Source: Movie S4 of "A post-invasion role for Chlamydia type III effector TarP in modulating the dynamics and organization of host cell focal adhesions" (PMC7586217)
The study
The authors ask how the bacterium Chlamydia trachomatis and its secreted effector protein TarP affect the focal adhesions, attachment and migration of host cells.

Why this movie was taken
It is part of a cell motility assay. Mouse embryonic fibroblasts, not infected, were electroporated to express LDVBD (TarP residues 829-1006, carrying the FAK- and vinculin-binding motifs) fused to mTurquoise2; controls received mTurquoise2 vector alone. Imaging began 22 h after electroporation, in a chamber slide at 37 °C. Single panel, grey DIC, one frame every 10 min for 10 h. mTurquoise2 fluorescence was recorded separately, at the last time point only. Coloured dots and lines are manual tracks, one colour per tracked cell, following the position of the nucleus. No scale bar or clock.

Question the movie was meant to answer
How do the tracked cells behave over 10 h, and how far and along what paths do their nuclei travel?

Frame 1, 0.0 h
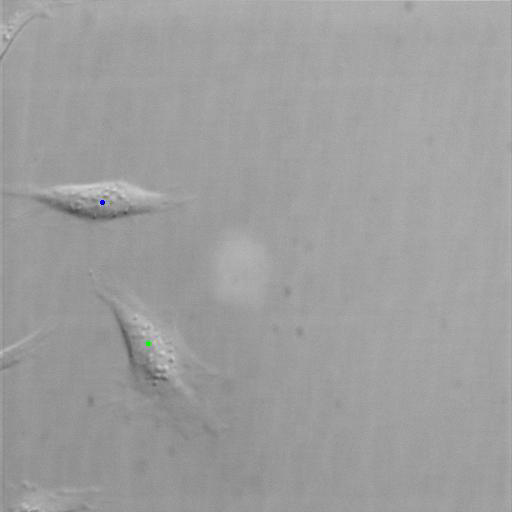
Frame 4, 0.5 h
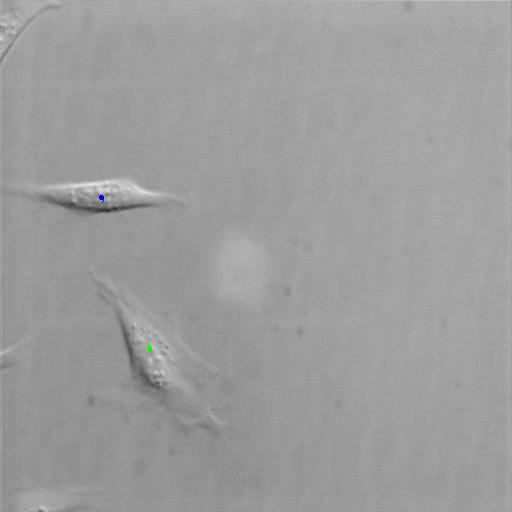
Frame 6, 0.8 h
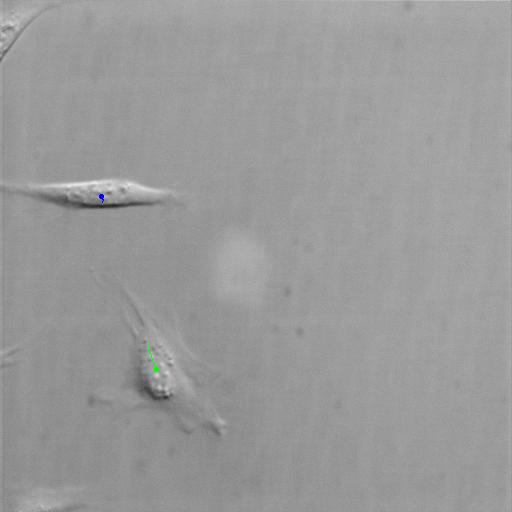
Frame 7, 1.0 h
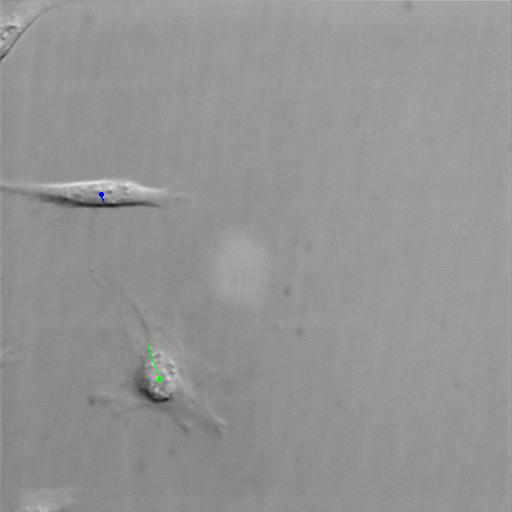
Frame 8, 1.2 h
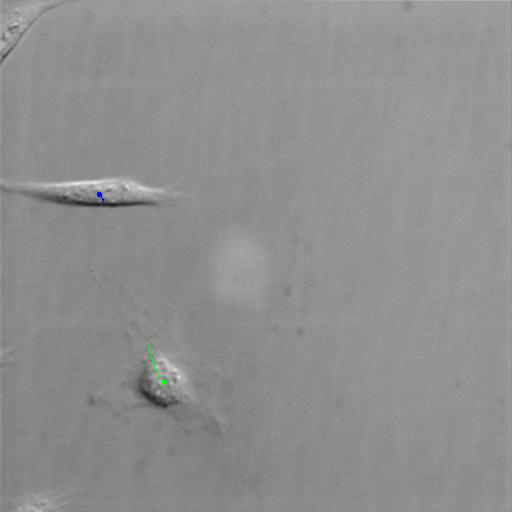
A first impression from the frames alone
Four separate cells shrink and recover together in the first 2.5 h. Seen: while the polarised cell drains its tail and rounds (0.5-1.3 h), the spindle cell narrows and its open-side process shortens. The neighbouring untracked process withdraws by 0.5-0.8 h, is almost absent at 1.2-1.3 h, and is back near its starting reach by about 2.5 h. The lower-edge cell nearly leaves view at about 1.3-1.7 h and then returns. Near the end of this window the spindle regains open-side fingers. The mark at the old tail tip stays in place, so a stage shift does not explain it. Established: fibroblasts contract through RhoA/myosin when temperature, pH, serum factors, shear or light exposure change. Inference: a culture-wide stimulus at the start of imaging may have triggered the polarised cell's only large nuclear jump. That would weaken both the cell-autonomous rear-release reading in the notes and the use of this jump as a motility measure. A focus change is a real rival, because contrast rose at the same time and thin processes can fade out of focus.

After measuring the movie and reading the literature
Four of five cells retract early, cause open
In the first two hours of this movie four of the five cells in view narrowed or pulled in their extensions at roughly the same time while the fifth advanced, but a test that does not preselect cells finds nothing exceptional and no control shows it, so a shared disturbance is possible but unproven.

Fibroblasts normally extend and pull in processes on their own schedules. The first reader saw four cells shrink and recover together in the first 2.5 h and proposed a culture-wide stimulus.

The tests this needs are a selection-free synchrony test, controls, and a log or reporter of the stimulus. The first came out against it: tiling the whole field, 8 tiles lost and 5 gained area of 18 occupied, rank 7 of 53 windows. The controls gave no clear repeat in 0 of 3 movies, with threshold-dependent ranks. The third cannot be run.

What is seen: 4 of 5 cells shrank. The spindle narrowed from 31 to 20 px, the polarised cell's tail shortened from 76 to 29 px as its body rounded, the left process fell from 1076 to 126 px in area, and the lower-edge cell from 2218 to 592 px. Half-times lie between frames 4 and 7. Random shifts of these chosen traces rarely match the clustering (p = 0.0014; 0.002-0.020 leaving one out), but they were chosen because they shrank. The fifth cell advanced. Only 1 of 4 recovered by 2.5 h.

In the same hour the background fell by about 15 grey levels, uniformly, and edge contrast doubled even in the advancing cell. Darkening did not trigger the retraction: the spindle narrows from frame 1, and the largest nuclear step (20 px, frame 5 to 6) precedes the steepest fall. Focus contributed at most partly: an edge deepened without changing width, by a measure that detects blur, and a nucleus moved 55 px. No sample-plane focus reference exists.

Figure S5 identifies this file as the LDVBD movie. The lower-edge cell, dark there, shrank too, so 1 of 4 shrinkers gives evidence against an LDVBD effect.

I put clustered ordinary retractions at about 45%, a shared start-up disturbance at 35%, focus or contrast at 15%. The cause is untested; nothing here bears on RhoA or myosin.

The tracked jump is real. One of 2 tracked cells gained a net 55 px by frame 16, against 50 px at the end, with 73 of 157 px of path in that window. Treating it as induced would lower LDVBD motility, so it would not weaken the paper's conclusion.

The paper plots tracks, speed and distance only and does not mention the event. Abrupt fibroblast tail retraction is known (PMC10881163). What would be new, synchrony across neighbours, is not established.

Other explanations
1. Shared start-up disturbance (thermal, medium, handling), about 35%. FOR: clustered half-times; simultaneous optical change; imaging in live-cell solution with 5% serum, so a recent medium change is likely (inference); the lower-edge cell shrank although dark in Figure S5. AGAINST: tile test; advancing fifth cell; no shared recovery; 0 of 3 other movies. The darkening is not the trigger: spindle narrowing starts at frame 1 and the largest nuclear step (20.3 px, frame 5-6) precedes the steepest darkening (frames 6-8). Stray light or an offset shift would give the same additive fall; the vector movie has a one-frame additive +40.
2. Focus or DIC-contrast change hiding thin parts, about 15% as the main cause. FOR: contrast doubled, including in a cell that did not shrink; no sample-plane focus reference was found; the polarised cell's fine/coarse detail ratio fell 0.64 -> 0.42 over frames 1-9, though its rounding could do that. AGAINST: top-left edge width stayed 1.0-1.3 px over frames 1-12 while depth went 18 -> 36, and the metric detects added blur; it later widened to 1.2-1.9 px, so focus was not perfectly constant. The left process moved and forked rather than fading in place. The nucleus moved 55 px, which defocus cannot do.
3. LDVBD-driven contraction, about 4%: 1 of the 4 shrinking cells (lower-edge) is dark in S5; the left process is nearly out of view there, so its expression is unknown.
4. Stage shift, under 1%.

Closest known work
PMC10881163 (opened at keyword passages), nearest: fibroblasts migrate discontinuously with irregular, abrupt retractions of a narrow trailing edge. Same: the tail retraction. Left as new: only the possible clustering across 4 of 5 cells, which is unproven.
PMC11378911 (opened at keyword passages): Rho is active in retractions; exogenous Rho activation contracts cells. Differs: endothelial cells, deliberate stimulus.
PMC7618379 (opened at keyword passages): drift and phototoxicity in live imaging; no start-up contraction in what was read.
PMC4766498 (abstract only): PDGF or ROCK-inhibitor pulses drive fibroblast edge movement.
PMC7586217 (source): not reported.
Searches found no report of synchronous start-up contraction.

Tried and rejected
- Selection-free tile test: window 1 unexceptional in the main movie; ranks in the controls depend on threshold. It weakens the claim and lowered its probability.
- Total covered area: 19125 px at frame 1, 14868 at frame 9, 18794 at frame 16; noisy, confounded by rising contrast and by mask fringes round the polarised cell, whose own masked area barely changed (10149 -> 9163 px).
- Pairwise correlations over frames 1-16: mixed signs (-0.55 to 0.89), too few points; does not support common timing.
- First kymographs: lines missed two targets; redrawn, where the left-process line still failed and masked area was used.
- Background marks as focus control: too faint or probably in the optics; no sample-plane focus reference.
- Fine/coarse ratio: spindle flat, polarised cell falls; confounded by shape.
- Cannot be run here: full uncropped field, other positions, z-stacks, temperature or CO2 logs, RhoA or myosin reporter.

